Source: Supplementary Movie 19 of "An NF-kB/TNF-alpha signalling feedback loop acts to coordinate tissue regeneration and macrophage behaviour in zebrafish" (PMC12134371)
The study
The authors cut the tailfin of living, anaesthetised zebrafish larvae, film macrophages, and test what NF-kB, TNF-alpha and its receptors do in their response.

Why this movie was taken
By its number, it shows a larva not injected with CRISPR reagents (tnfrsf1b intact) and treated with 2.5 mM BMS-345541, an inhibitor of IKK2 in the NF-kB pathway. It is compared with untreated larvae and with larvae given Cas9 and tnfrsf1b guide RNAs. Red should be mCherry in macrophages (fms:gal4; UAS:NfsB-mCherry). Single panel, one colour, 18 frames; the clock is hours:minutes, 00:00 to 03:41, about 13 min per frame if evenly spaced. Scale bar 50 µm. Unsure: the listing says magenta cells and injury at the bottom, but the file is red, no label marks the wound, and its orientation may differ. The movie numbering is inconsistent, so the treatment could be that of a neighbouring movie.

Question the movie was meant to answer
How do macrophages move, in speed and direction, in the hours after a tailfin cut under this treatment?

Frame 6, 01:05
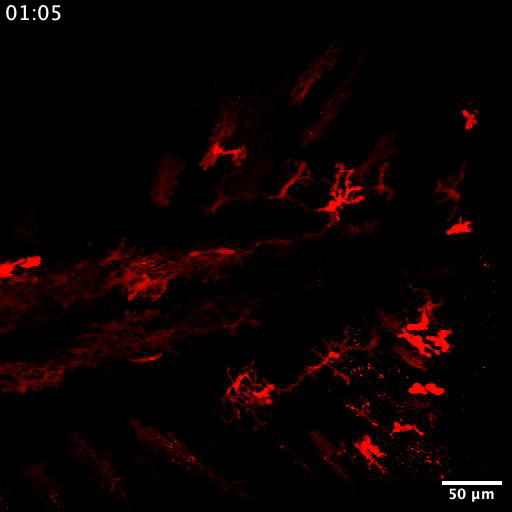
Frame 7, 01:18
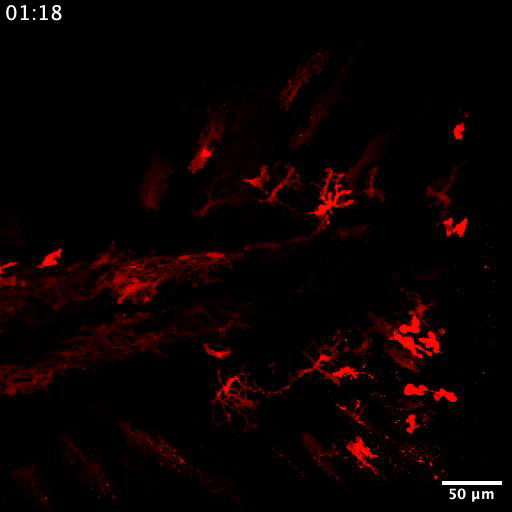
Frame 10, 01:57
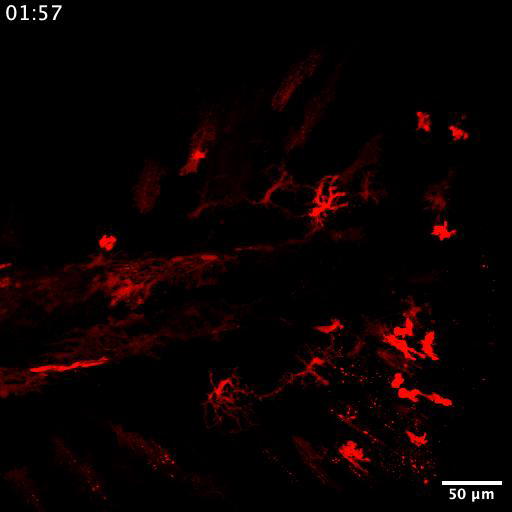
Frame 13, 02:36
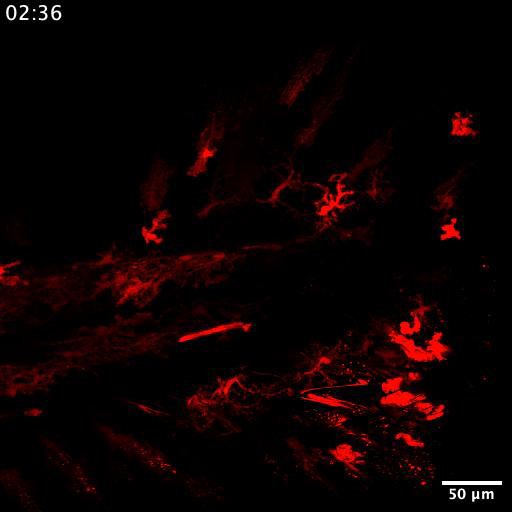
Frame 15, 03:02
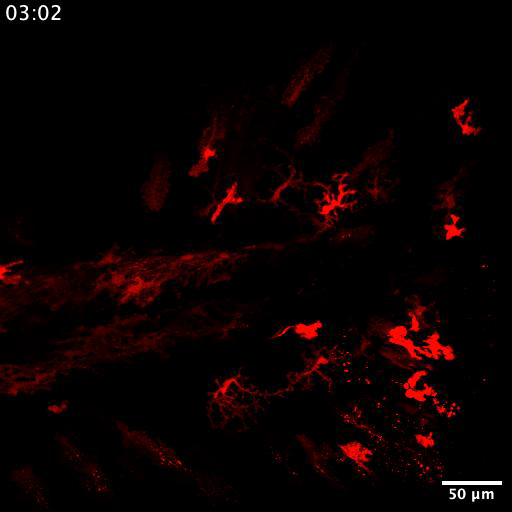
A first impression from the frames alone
The half of a tethered macrophage pair nearest the distal margin breaks into lasting round fragments, while its partner stays whole. Seen: a two-lobed body (01:05) draws apart on a strand (01:18) and becomes a continuous elongated body (01:57-02:10). Its distal half beads at 02:23 and is a group of separate round bodies by 02:49-03:41. The proximal half keeps reshaping as an intact cell. Neighbours only tens of µm away do not visibly clear the fragments. The fragments lie distal to the other ventral cluster cells. Inference: this could be apoptosis of one daughter or partner, failed abscission, or a macrophage part that crossed the cut edge, tore and was shed. Survival of one half and neglect of the debris by nearby macrophages are both worth explaining. NF-kB inhibition can sensitise cells to TNF-induced death (established in other systems), so a link is possible but untested here.

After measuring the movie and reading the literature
One macrophage lobe near the cut crumbles
In one fish larva, the outer of two joined immune-cell bodies near the tail cut broke within about 40 minutes into five to seven pieces that lasted to the end of the film, while the inner one stayed whole; this was seen once, in one of six movies.

First, what is untested: no nucleus, death marker, brightfield or depth is available, so the cause of this event cannot be decided from the movie.

What is seen, once (1 event, 1 larva, 1 of 6 movies): an elongated body near the ventral distal margin at frame 5 becomes two-lobed at frame 6 and a strand-linked dumbbell at frame 7, with lobes of 213 and 197 px about 25 µm apart. Nearby single cells measure 144-184 px, so this may be two cells or one stretched cell. The distal lobe is one component through frame 11, beads at frame 12, and from frame 14 to the end is five to seven pieces at threshold 100 (four to six at threshold 60, five to ten at 150). Break-up is progressive: a large chunk at frame 14 is smaller by frame 18. The inner body stays connected and is joined by a second macrophage.

It is not explained by drift or by old puncta: the box was dark before the lobe came, and the pieces last 52 minutes. Most red remains, which leans towards membrane-intact disassembly rather than lysis. Several measurements weaken this: area and summed red swing by about a third between frames, saturation falls from 0.14 to 0.06, and beading begins as the larva moves (frame 12 correlation 0.61, 0.59 and 0.73 in bands above the pair, 0.89 below it). Tearing, or shedding of part of a stretched cell, therefore remains possible. Apoptotic-type death is my best guess at about 50%.

Neglect of debris is not a finding. About 50 minutes without visible uptake is not clearly abnormal, and puncta are present in this larva from frame 1 and at the wound edge of S20 from its start, with no steady rise here.

No match was recognised in untreated S5 and S17, BMS-treated S6, tnfrsf1b-CRISPR S18, or tnfrsf1b-CRISPR plus BMS S20. S5 and S6 were viewed in part and some detector hits in S18 and S20 were not inspected. The drug link is unsupported.

Figs 4 and 7 and the searched text and supplement report migration only, not macrophage break-up. The nearest opened papers describe beaded disassembly of apoptotic monocytes in culture and macrophage apoptosis under NF-kB inhibitors, with little before 6 h. This is best read as a single probable macrophage death at a wound: a real but ordinary event.

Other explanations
1. A stretched single macrophage whose wound-side part was pulled off and broke up, about 25%. For: one continuous 413 px body at frame 5; bridge persists to frame 12. Against: each lobe has the area of a small whole neighbour. Not excluded without a nuclear marker.
2. Mechanical tearing or light damage with the movement at frames 12-13, about 15%. For: beading and movement coincide. Against: the band below the pair is well aligned in frame 12, the motion frame 8 produced no fragments, close neighbours stay whole.
3. Failed abscission or death of one daughter after division, about 5%. For: dumbbell at frame 7. Against: no clear mitotic rounding.
4. Imaging artefact (compression, smear, saturation, depth), about 5%. Against: five frames and three thresholds, intact cells beside it. Depth cannot be tested.
5. Old puncta uncovered by a departing cell: explains other hits; rejected here because the distal box was dark at frames 4-5.

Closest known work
Nearest opened: PMC4490561. Apoptotic monocytes in culture form 'beads-on-a-string' protrusions that shear into apoptotic bodies. Same: monocyte-lineage cell, beads, separate fragments. Different: in vitro, death confirmed, long thin protrusions rather than a lobe. Left as new: only a single, unconfirmed look-alike in a living wound.
PMC2365832 (opened): three NF-kB inhibitors cause apoptosis in RAW 264.7 macrophages. Different: other drugs, cultured mouse cells, little apoptosis before 6 h; here the event is at about 2.5 h on the movie clock, which argues against a simple match.
PMC4067955 (opened): zebrafish fin macrophages; passages found do not describe this.
PMC8091601 (not opened; abstract): IKK2 loss in mouse keratinocytes gives TNFR1-driven necroptosis and some apoptosis.
PMC6736209 (not opened; abstract): excess TNF causes necrosis of infected zebrafish macrophages.

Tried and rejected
Automatic detector for 'large body becomes small pieces' on four movies: finds the target but also cells moving off old puncta (14 hits in main, most not this event), so its counts are not rates. Ventral puncta count (21-38 per frame, present from frame 1, no steady rise) does not support accumulating debris; similar puncta are at the wound edge in S20 from its first frame. Claim of neglected clearance dropped as a finding: about 50 min without visible uptake is not clearly abnormal. Drug comparison not possible: one larva per movie, different sampling.

